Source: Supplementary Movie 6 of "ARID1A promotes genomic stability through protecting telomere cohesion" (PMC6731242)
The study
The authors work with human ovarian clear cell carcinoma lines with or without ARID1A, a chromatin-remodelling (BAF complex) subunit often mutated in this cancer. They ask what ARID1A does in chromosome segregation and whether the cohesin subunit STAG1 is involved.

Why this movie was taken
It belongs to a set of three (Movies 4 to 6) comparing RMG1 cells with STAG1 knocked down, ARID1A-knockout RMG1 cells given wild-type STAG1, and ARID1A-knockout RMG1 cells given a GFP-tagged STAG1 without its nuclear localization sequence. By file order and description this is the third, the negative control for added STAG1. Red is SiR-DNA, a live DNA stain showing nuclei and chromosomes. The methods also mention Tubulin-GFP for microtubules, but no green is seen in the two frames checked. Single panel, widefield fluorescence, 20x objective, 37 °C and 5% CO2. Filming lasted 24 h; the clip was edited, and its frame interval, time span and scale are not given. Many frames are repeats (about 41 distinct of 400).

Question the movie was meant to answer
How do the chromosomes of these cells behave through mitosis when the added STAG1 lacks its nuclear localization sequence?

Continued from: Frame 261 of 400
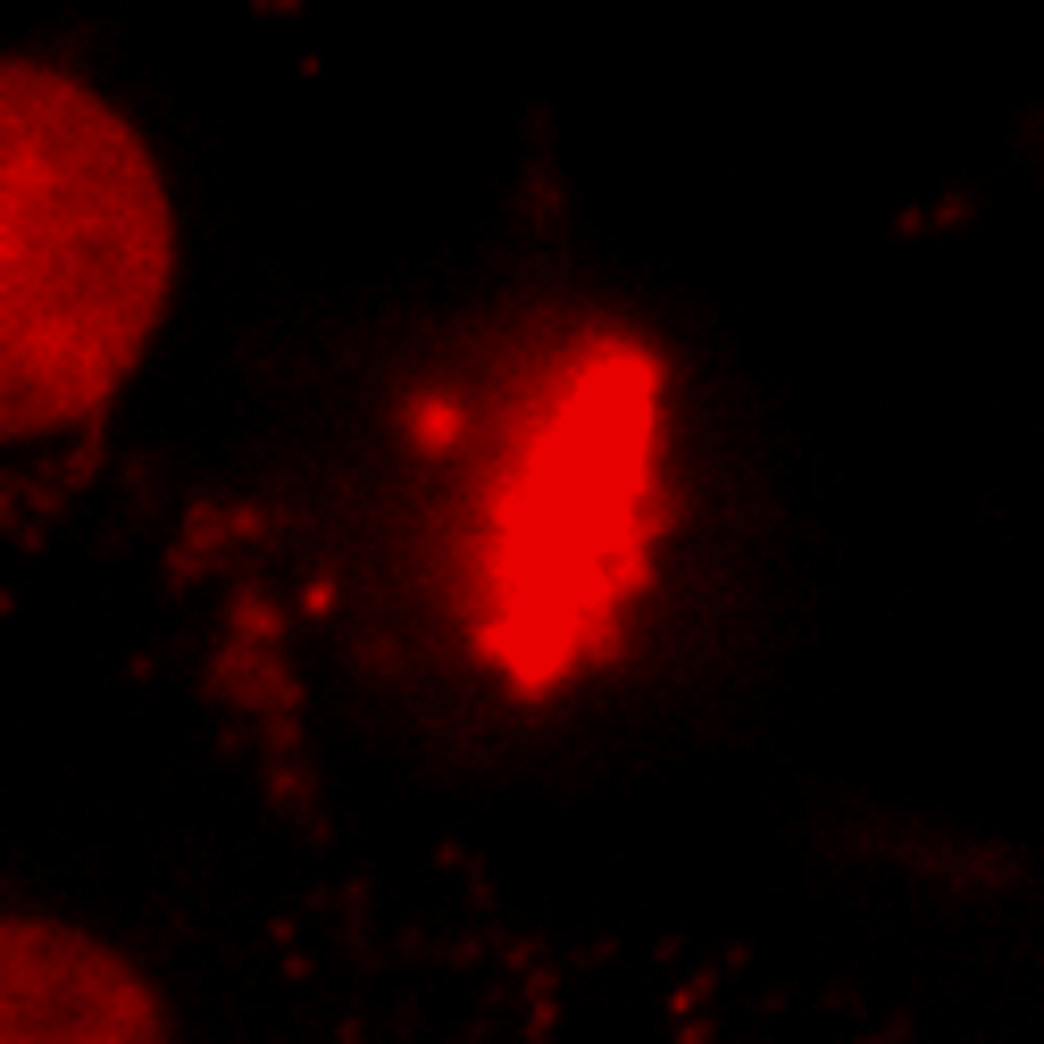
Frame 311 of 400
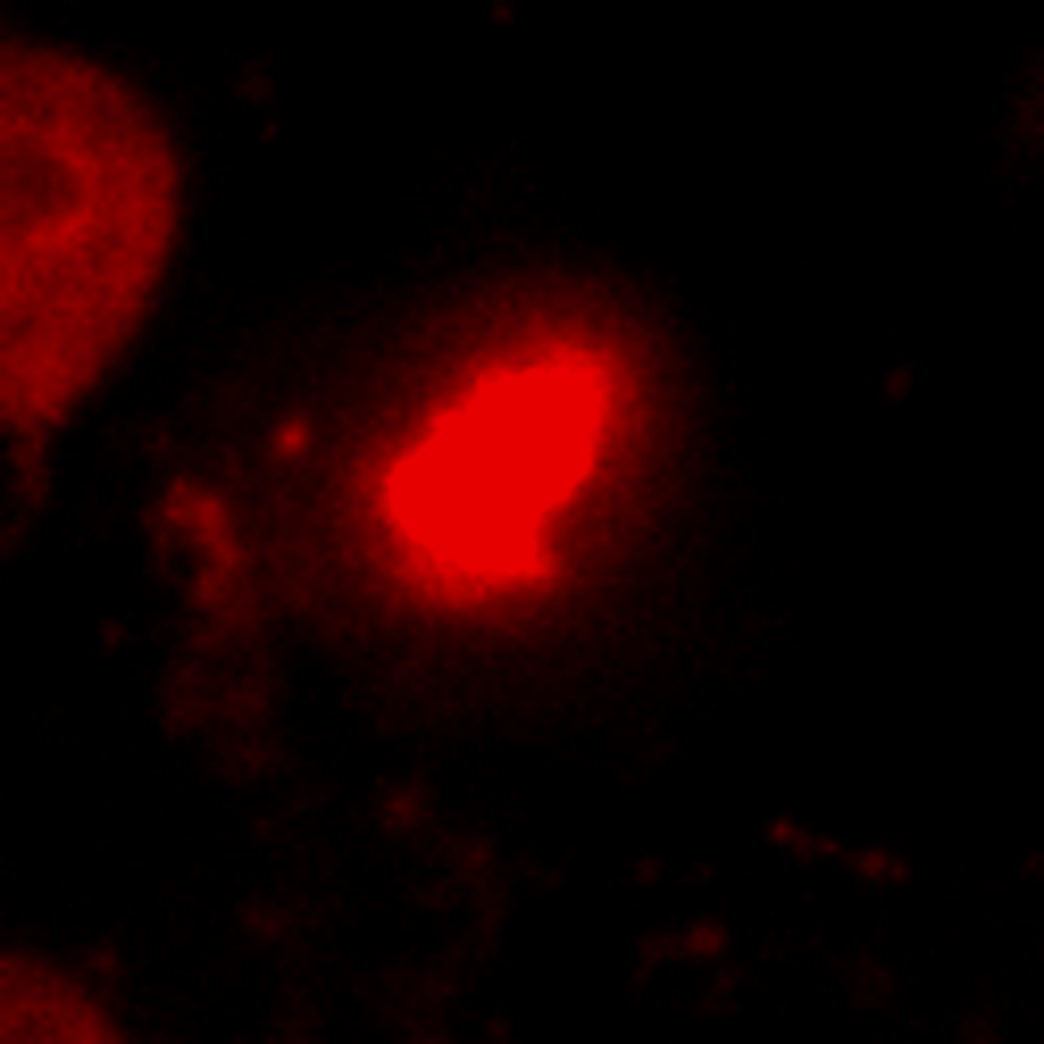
The cell finishes most of its chromosome alignment and, at the end, is probably just entering anaphase. The off-plate body disappears as chromatin thickens the plate on the same side, which supports late congression, though it could also have tilted out of focus. Fringes and a side spur then come and go while the plate turns and narrows into a compact, smooth bar, its tightest metaphase arrangement so far. Opposing kinetochore pulls and chromokinesin forces on arms probably produce this tightening.

That compact form is brief: in one step the mass becomes about a tenth shorter and a third wider, with one protruding corner. This is the shape expected when sisters have just begun to part but the gap is too narrow to resolve. In the companion movie of a knockout cell given wild-type STAG1, the plate broadens in the same way in the last step before it splits. Spindle tilt remains possible, partly exaggerated by a focus shift that also brings a nucleolus into view in a neighbour, because no gap divides the mass yet.

A small spot is visible on one side in the later steps, roughly where a pole might lie. It could be a polar chromosome or a dye-holding organelle. If it is a chromosome and anaphase has begun, the checkpoint did not wait for it.

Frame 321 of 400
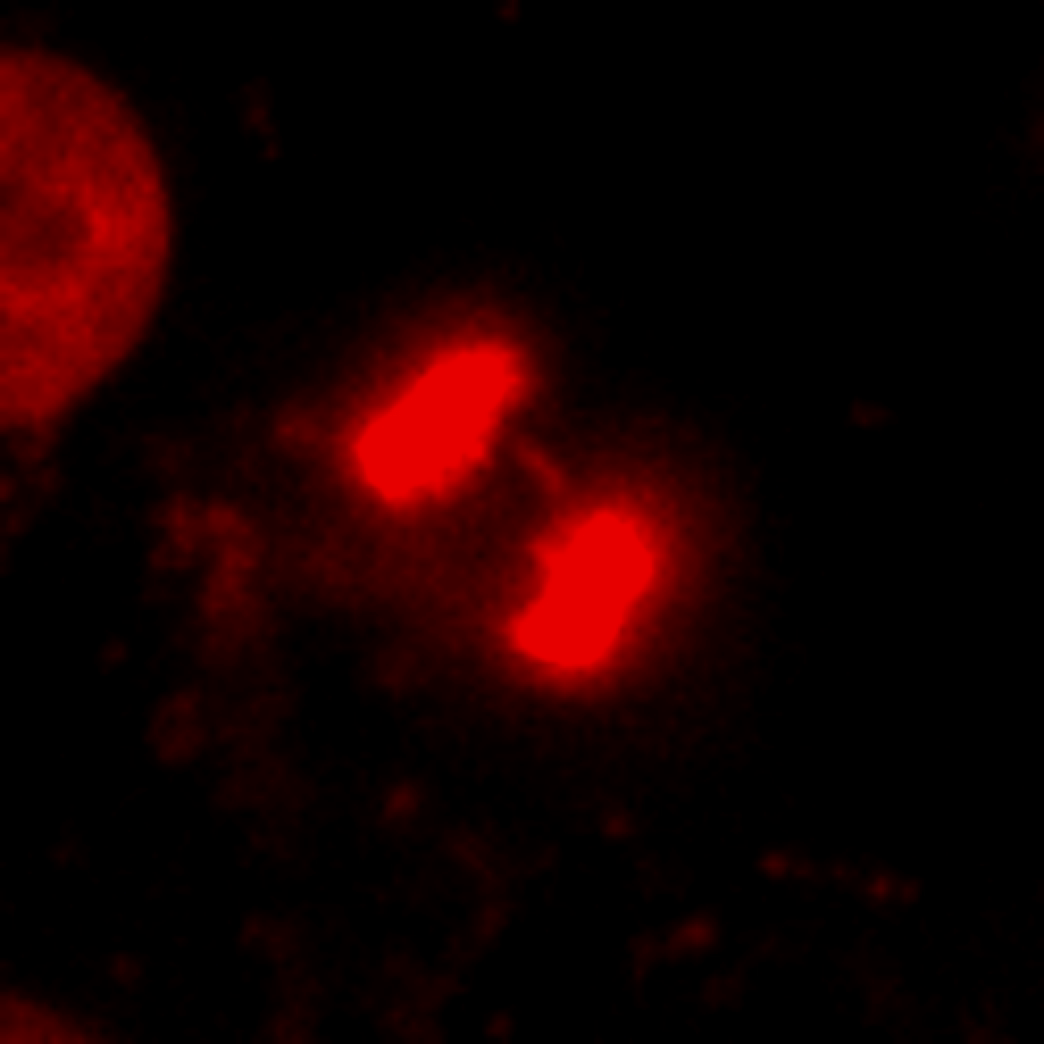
The cell is in anaphase: within one distinct step, its single chromosome mass splits into two roughly parallel sets of nearly equal size, about one bar-length apart. The broadening just before was probably the first parting of sisters. The spindle checkpoint was therefore probably satisfied, allowing APC/C to activate separase. In other human cells, separase cleaves the remaining cohesin, and shortening kinetochore fibres and spindle elongation pull the sisters apart.

Separation is not clean. A thin, faint SiR-DNA strand lies between the sets, near one end and along the axis of separation, clearly brighter than the gap on either side. It fades near one set and merges into the glow of the other, so neither attachment is clear. It is probably a chromatin bridge or a lagging chromosome, perhaps from sisters still linked by residual cohesion or catenated DNA; a stretched arm remains possible. The dye itself is another candidate cause, since SiR-DNA under imaging light can entangle sister chromatids in other human lines, usually as heavy bridges joining whole sets (PMC10509460). A spur on one set facing the gap may be a trailing arm.

The small side spot becomes a hazy body beside one set; its identity is unresolved. Bulk segregation thus proceeds, and whether the strand resolves is the next question.

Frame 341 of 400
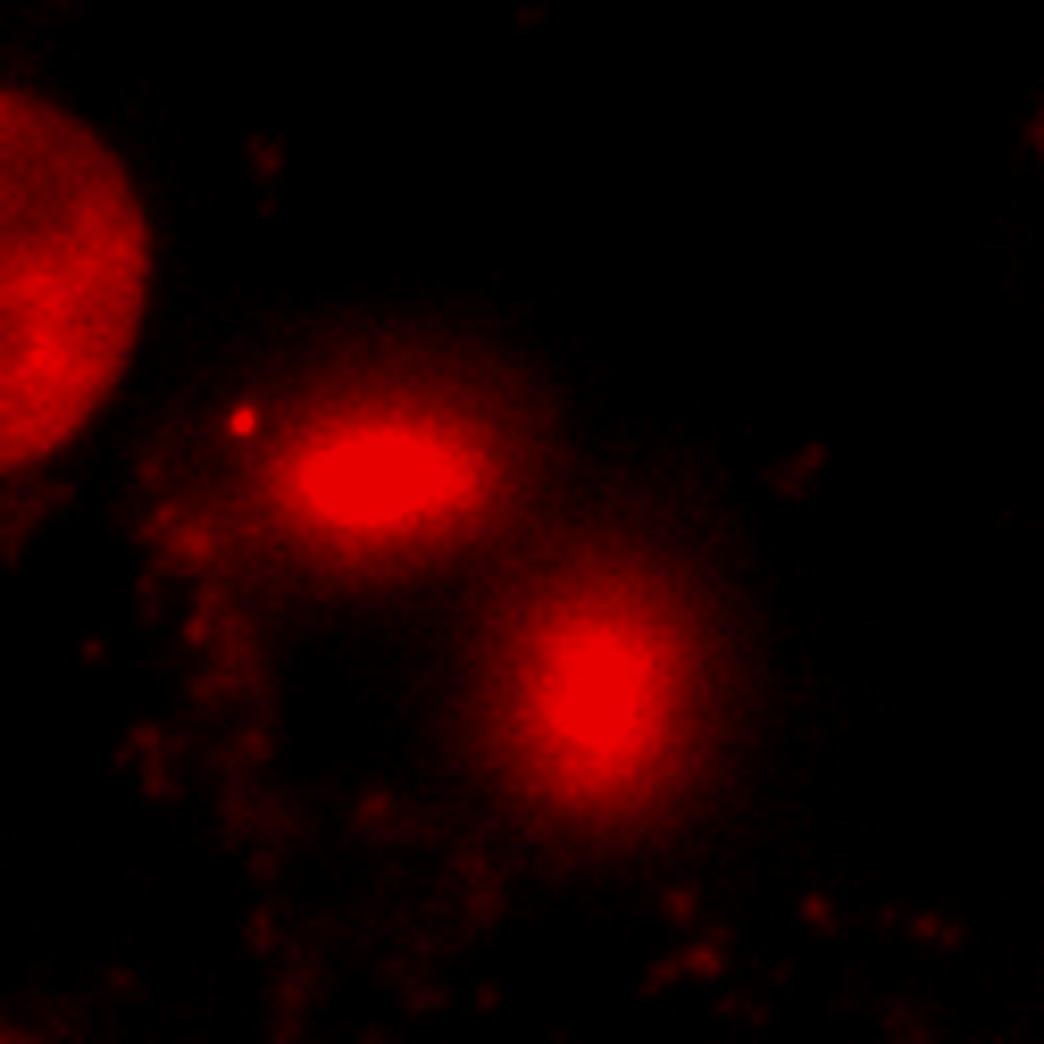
The cell completes bulk segregation, probably in late anaphase (anaphase B). The two chromosome sets move well over a third farther apart, about two thirds of it in the first step. They also stop being parallel and swing until they lie nearly at right angles, probably as the spindle bends and the daughters reposition. Cytokinesis cannot be followed: the faint cytoplasmic dye could in principle outline a furrow, but glow from the chromosomes covers the midzone.

The strand disappears in the first step and stays absent. The first step is only slightly softer in focus, too little to hide a strand as bright as before, so whatever linked or trailed there probably broke, resolved or retracted, perhaps through late separase or topoisomerase II activity. This weakens the reading of a lasting bridge, although a much thinner thread, or one well out of the focal plane, could escape detection.

A compact, bright body now lies outside one set, probably the side spot sharpening. It could be a missegregated chromosome or fragment that might form a micronucleus, but a dye aggregate remains possible. The sets blur while the spot sharpens, so it probably lies at a different height, and the soft edges need not mean decondensation.

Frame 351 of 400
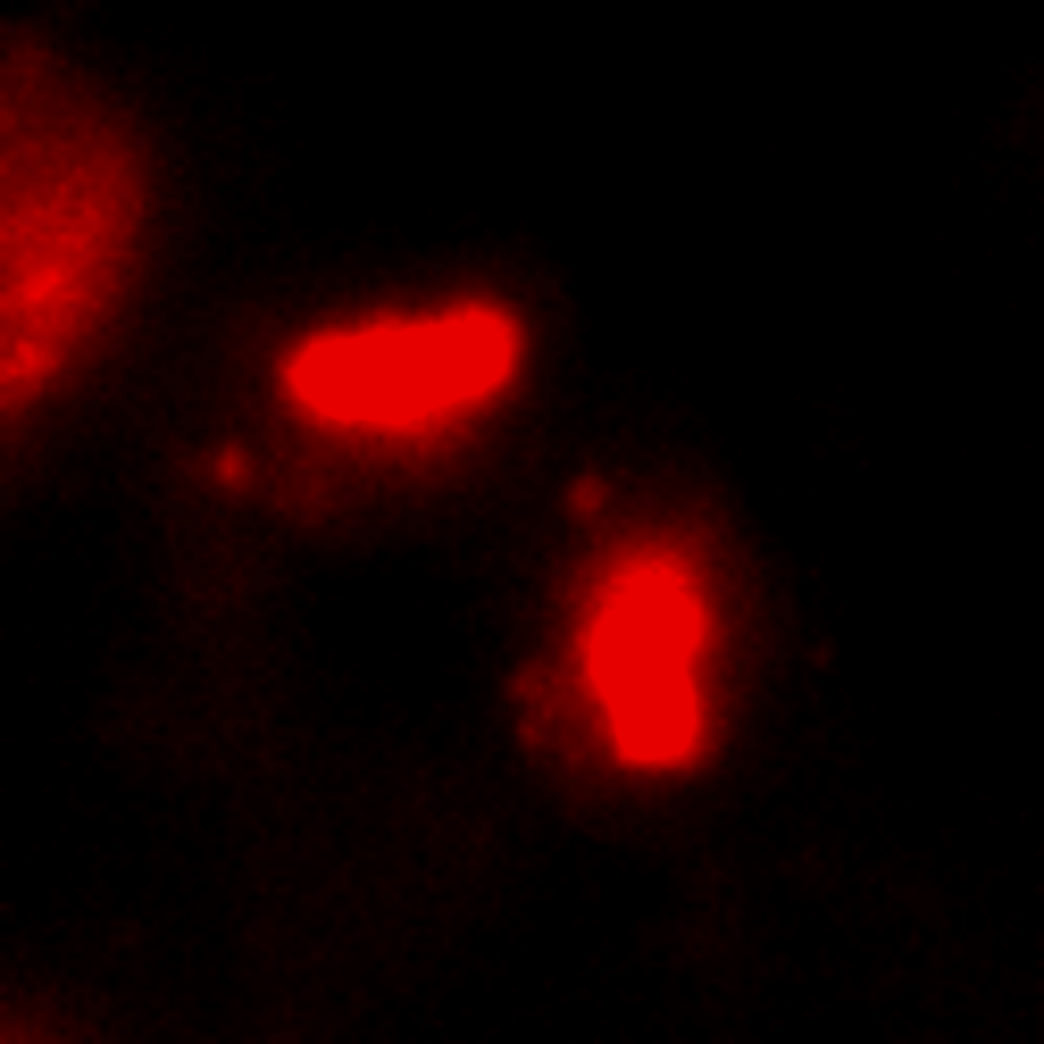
The daughter chromosome sets move about a fifth farther apart and remain compact, so the cell is in late anaphase or early telophase with its daughters probably beginning to spread, although levelling of a tilted division axis could account for part of the increase. The sets stay at nearly a right angle to each other, more than spindle elongation alone would produce; cortical forces during cytokinesis probably reposition them, but no furrow is visible.

Both sets regain crisp, lobed edges as a neighbouring nucleus blurs, so their earlier softness was mainly focus, and the chromatin has not visibly decondensed. No SiR-DNA strand joins them even in this sharp view, which further weakens the reading of a lasting bridge.

The bright side body is no longer where it was. A dimmer spot lies on another flank of the same set, nearer where the organelles were, so it may be a different body rather than the same one moving; in either case nothing ties it to the chromosomes. Two other faint bodies appear. One sits in the gap between the sets, about a third of a set length from the set farther from the neighbouring nucleus and at the end of the gap where the strand lay. The other is a small clump against that same set's flank. They are about as bright as dye-holding organelles, so neither is a confirmed micronucleus or lagging chromosome.

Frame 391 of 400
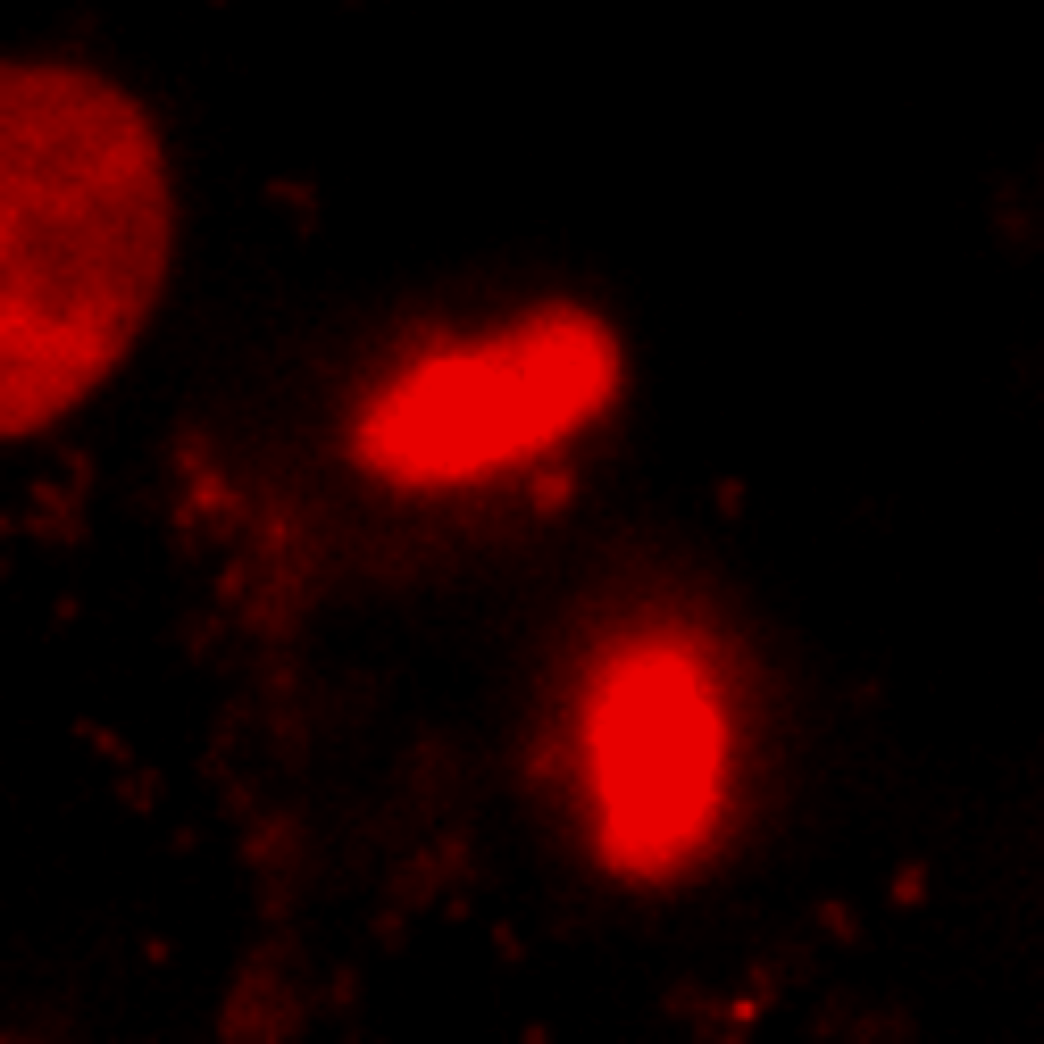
The daughter cells stop separating and probably begin forming nuclei in telophase. The chromosome sets part slightly more at first, then drift back to about their earlier spacing, so spindle-driven separation has probably ended. Both sets now cover roughly 15 to 20 percent more area: the one nearer the neighbouring nucleus lengthens and tilts late, and the other loses its waist and becomes a fuller, smoother oval. In other cells, chromatin rounds and swells as the envelope reseals and nuclear import resumes; that could be starting here, but SiR-DNA is saturated, hiding decondensation, and the focus has shifted.

Many dim cytoplasmic clumps come into view with that shift, and the spot last seen on the near set's flank now lies among them, so it is probably a dye-holding organelle. The compact bright side body seen before it cannot be traced to it with confidence: a similar body shows for one step beside the near set and then vanishes, and it stays unidentified.

The body between the sets is present at every step. It goes from nearer the far set to beside the near one as that set closes on it, so it is not fixed to either chromosome mass. The faint clump on the far set's flank persists and stays with that set. Either could be a small fragment and potentially a micronucleus, or dye in an organelle.

No bridge is visible. This cell aligned late but separated its bulk chromatin; one cell cannot show whether cytoplasmic STAG1 failed to rescue segregation.

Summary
Human cells divide by condensing their chromosomes, attaching them to a spindle, and cutting the cohesin that holds sisters together once all are aligned. The frame interval is unknown, so times are frame numbers; each image is held for ten frames, giving 40 distinct steps. This ARID1A-knockout cell stays in interphase through about frame 101. Its chromatin coarsens gradually from then to 191, probably through late G2 and prophase, while its neighbours' texture stays flat. The envelope probably breaks down between 191 and 201, when the smooth nucleus becomes a knobbly chromosome mass, and the cell then rounds up. Chromatin lies off the mass from 211 to 261, then mostly joins a compact plate by 301. The plate broadens at 311, probably as anaphase begins, and by 321 the sisters have split into two nearly equal sets with a faint strand between them. The strand is gone by 331. The sets move farther apart until about 371, lie nearly at right angles from 341, and probably start rebuilding nuclei by 391. Spindle, cohesin, envelope and cytokinesis were never visible, so those steps are inferred. The neighbours stay in interphase.

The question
Partly. In this cell, chromosomes condense, align late, and separate into two sets of similar size, with a possible brief anaphase defect. The last off-plate piece is seen six steps after envelope breakdown. In Movie 5, a knockout cell given wild-type STAG1, a single plate has formed within about four steps and the sets part with no comparable strand. Yet that cell takes longer from breakdown to anaphase (about 18 steps against 12), so this one is not arrested, if the intervals match. The strand is also mild beside the ARID1A-knockout cell of Movie 2, where several bridges join the sets. If added STAG1 must enter the nucleus to work, a persisting defect is expected. The late alignment and strand fit that but do not prove it: one cell per condition, no visible GFP, and no mitosis in the part of Movie 4 that could be read. In HeLa cells, STAG1 lacking its N-terminal localization signal is mostly cytoplasmic (PMC3371031); here its location is unknown.

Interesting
First, a small body in the gap is seen at every step from 351 to 391, first nearer one set and finally beside the other, at the end where the strand lay at 321. It could be a remnant of the strand and might become a micronucleus. Confidence is low: it was not seen at 331 or 341, and dye-holding organelles look similar. Lamin and telomere or centromere labels, with longer filming, would test it.

Second, the strand may owe something to the dye. SiR-DNA under imaging light causes dose-dependent anaphase bridges in four other human lines without slowing early mitosis or lengthening mitosis overall (PMC10509460). The dye is therefore a better suspect for the strand than for the late alignment, which could reflect weakened cohesion or poor kinetochore attachment. I am fairly confident of the late alignment but not its cause. Tagged histone instead of SiR-DNA, with kinetochore and Mad2 reporters across all three conditions, would separate these.

Third, the daughter sets go from nearly parallel at 321 to nearly perpendicular by 341, within two steps. Uneven cortical pulling or daughter spreading could turn them. I am confident of the turn, less so of the mechanism. Tubulin and actin imaging in three dimensions, with myosin or dynein inhibited after anaphase onset, would help.

